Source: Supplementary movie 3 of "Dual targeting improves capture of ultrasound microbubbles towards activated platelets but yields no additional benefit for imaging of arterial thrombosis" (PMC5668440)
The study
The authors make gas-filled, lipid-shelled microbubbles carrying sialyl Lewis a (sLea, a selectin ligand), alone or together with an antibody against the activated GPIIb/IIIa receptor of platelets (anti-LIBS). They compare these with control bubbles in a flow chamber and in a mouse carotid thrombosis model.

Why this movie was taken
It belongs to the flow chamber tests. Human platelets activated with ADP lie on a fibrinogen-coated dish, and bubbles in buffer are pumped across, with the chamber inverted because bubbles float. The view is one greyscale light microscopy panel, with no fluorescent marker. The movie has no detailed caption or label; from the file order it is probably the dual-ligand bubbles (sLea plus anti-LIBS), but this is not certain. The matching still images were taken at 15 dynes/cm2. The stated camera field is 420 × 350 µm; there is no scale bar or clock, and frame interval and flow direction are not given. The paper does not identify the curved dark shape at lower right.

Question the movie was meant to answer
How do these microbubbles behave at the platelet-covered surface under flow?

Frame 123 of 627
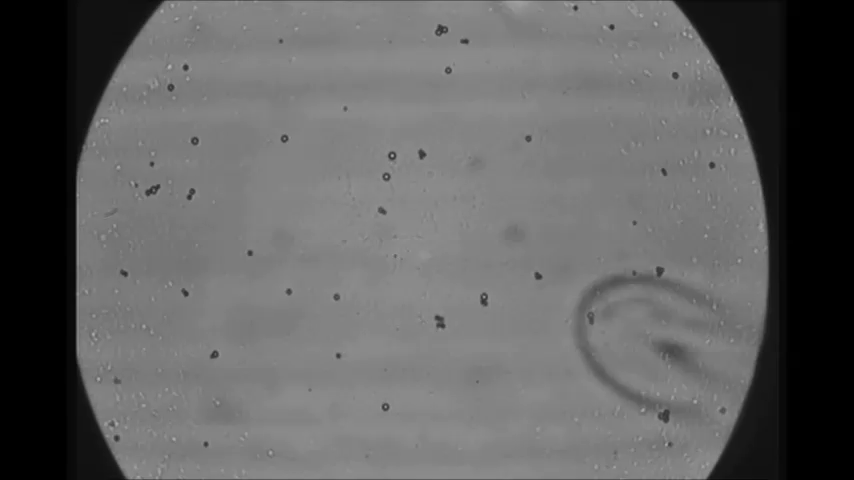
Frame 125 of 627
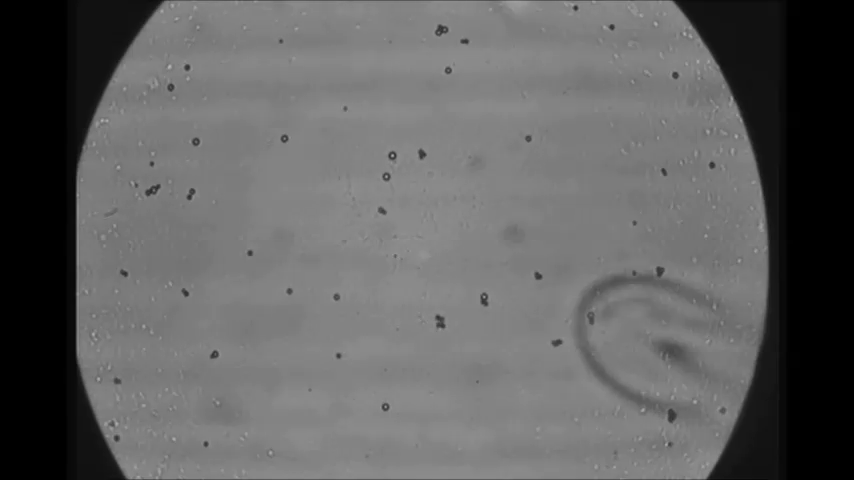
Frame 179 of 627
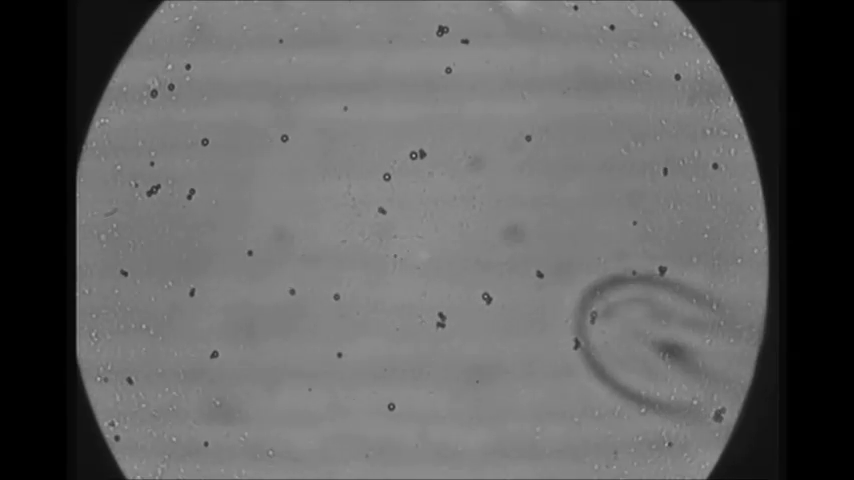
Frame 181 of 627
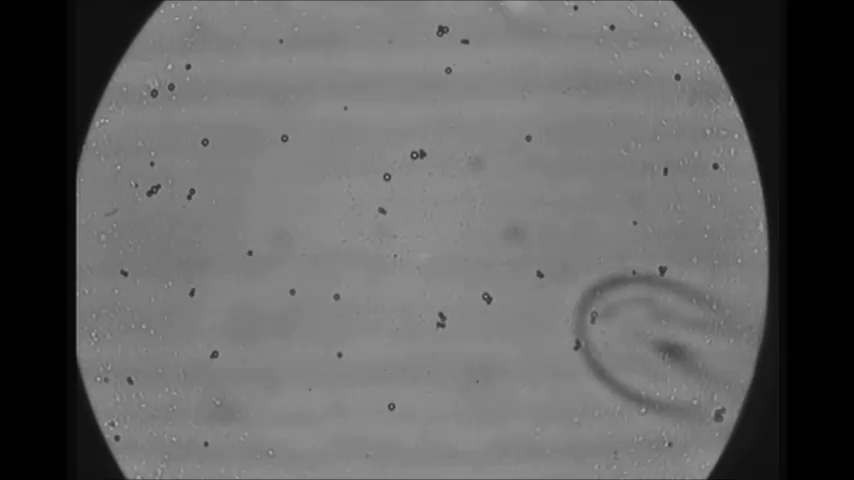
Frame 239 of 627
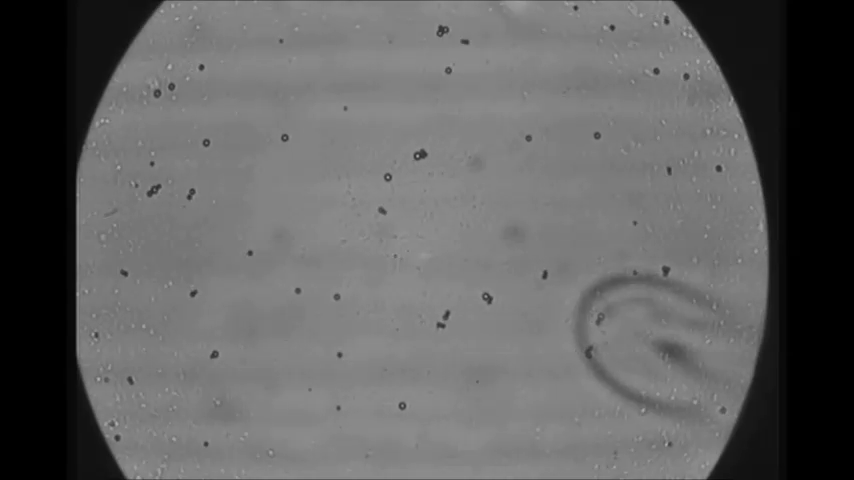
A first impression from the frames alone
Newly captured singles follow one course: creep, slow down, then arrest after a similar short distance. Seen across the sheets: six single newcomers, far apart and captured at different times, each creep downstream after capture, slow progressively, then keep their place until the last frame. By eye each covers about 4-9 µm and stops roughly 50-90 frames after it is first seen. The early ones then hold for more than 400 frames. The notes treated creep and hold as an uneven mixture; this looks more like a programme that starts at capture. A fixed speck in the close-up does not move, so this is not stage drift, and other bubbles keep rolling, so flow had not stopped. Simple selectin-like rolling would be expected to run at a roughly steady mean speed. Slowing to arrest fits bonds that accumulate with contact time, such as the antibody binding GPIIb/IIIa or ligand lipids gathering in the contact patch of the fluid shell. That mechanism is a guess; ligand-poor patches rolling away, or nonspecific sticking that ages, could also do it.

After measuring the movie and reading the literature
Captured bubbles roll, then stop at scattered times
Gas bubbles caught by a platelet surface creep a few micrometres and then many stop for good (24 of 35 with both ligands), but at widely different times and distances, and 20 of 43 bubbles without the antibody stop too.

Three tests needed here are missing or went against a simple answer. There are no antibody-only bubbles or repeat movies. Fixed sticky spots could not be tested, because only one other rolling track crossed an arrest site in each movie. And a single constant arrest rate, my own first reading, fails after 90 frames.

All six bubbles the first reader picked do creep and stop, within 34-84 frames, and then gain only 1-2 px to the end. Static specks barely move, compression adds little, and young bubbles always outpace older newcomers, so flow had not faded.

The claim of one shared course does not hold for the 35 isolated newcomers. Mean speed falls strongly, and 24 of 35 arrest. But arrest ages and distances are widely scattered (CV 0.76 and 0.70), one named bubble travels 21 px, and some bubbles creep throughout. Arrest is about equally frequent at ages 0-45 and 45-90 (14 and 7 events, 1.3 and 1.2 per 100 frames) and rare later (3 events, 0.36). Bonds that simply build up with contact would be expected to raise this rate. A mixed population, some quick to stick and some long-lived rollers, fits better.

Whether single bubbles slow before stopping is undecided. Of 14 dual bubbles still moving at age 90, 8 are slower late than early (p=0.24). Yet the first frames are faster, and bubbles cover 0.58 (dual) and 0.63 (sLea) of their distance in half the time, more than constant-speed simulations give. Without the first 10 frames the dual value, 0.49, fits either model; the sLea value, 0.56, still favours some slowing.

Movies 1 to 3 match the control, sLea and dual panels of Fig 2g. Of 43 sLea-only newcomers, 20 also arrest, so arrest does not need the antibody. The early rate is about half the dual rate (ratio 2.0, 1.07-4.3), but the arrested fractions, 14 of 31 and 18 of 25, differ only at p=0.06, and p runs from 0.04 to 0.26 across definitions. Control bubbles show almost no captured rollers. Cause was not tested.

The source paper already reports the pattern. It defines firm adhesion as stopping within 5 seconds and holding for 10, plots it in Fig 2f, and proposes that selectin braking lets the antibody bind. Bond strengthening with time is known for antibody-coated microspheres. What is left is a description of arrest times in one movie per condition. I score it low.

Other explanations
1. Programme starting at capture (bonds or ligands accumulating with contact time). For: mean speed falls; half-time measure exceeds constant-speed simulation in both movies; sLea bubbles slower late than at capture (p=0.014). Against: scattered arrests, arrest rate falling rather than rising, 8 of 14 dual bubbles slower late is not significant, and sLea-only bubbles do it (so not antibody-specific). About 25%; could coexist with a mixture.
2. Single constant-rate (memoryless) arrest of steady rollers. For: Weibull shape 0.76 (0.58-1.11) in dual. Against: rate after age 90 is 0.36 vs 1.2-1.3; sLea shape 0.61 (0.44-0.97); faster first frames. About 10%.
3. Non-specific sticking. Control movie shows almost no captured rollers and the paper reports <1% capture on fibrinogen. About 5%.
4. Flow fading: in every 120-frame window young bubbles move 13-21 and older newcomers 0.9-6.8 px/100 frames. Excluded.
5. Drift or video compression: speck drift 0.5 px; keyframes carry 5% of motion vs 3.3% expected. Excluded.
6. Collision with other bubbles: only 2 of 24 dual and 3 of 20 sLea arrests have another tracked object within 14 px. Minor.
7. Survivor selection: 6 and 3 isolated newcomers lost at 16-100 frames. Minor.
8. Size: larger dual bubbles go further (Spearman 0.48, p=0.03) and longer (0.50, p=0.02), not in sLea (0.24 and 0.01). Contributory at most.

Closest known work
Nearest: PMC5668440, the source paper (opened): same movie, same creep-then-hold, scored as percent firm adhesion. Left as new: only the arrest times and distances measured here. PMC3443103 (opened in passages): antibody-coated 4.5 µm microspheres in laminar flow show time-dependent bond strengthening and rebinding on the subsecond scale; measured by detachment of arrested spheres, not rolling to arrest. PMC3654224 (opened in passages): review of leukocyte arrest, including receptors trapped in the contact area; cells, not bubbles. PMC6959371 (opened in passages): simulated rolling and adhesion regimes by ligand density and bond strength; bond number fluctuates about a mean. Searches in checks found no microbubble arrest-time kinetics; the index is open-access only, so absence is weak evidence.

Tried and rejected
My first reading, a nearly memoryless arrest rate, was tested by age and dropped: it holds only to age 90 in dual bubbles. First tracking runs failed (a check no output; a check filled the field border) and were fixed with a field mask. Rejected: drift, keyframe stepping, flow decay; survivor loss; collisions. Distance over circumference does not tighten the arrest point (CV 0.68 vs 0.70). Arrest definitions varied: 60-150 frames, 1-2.5 px. Sticky-spot test not possible (1 crossing per movie).

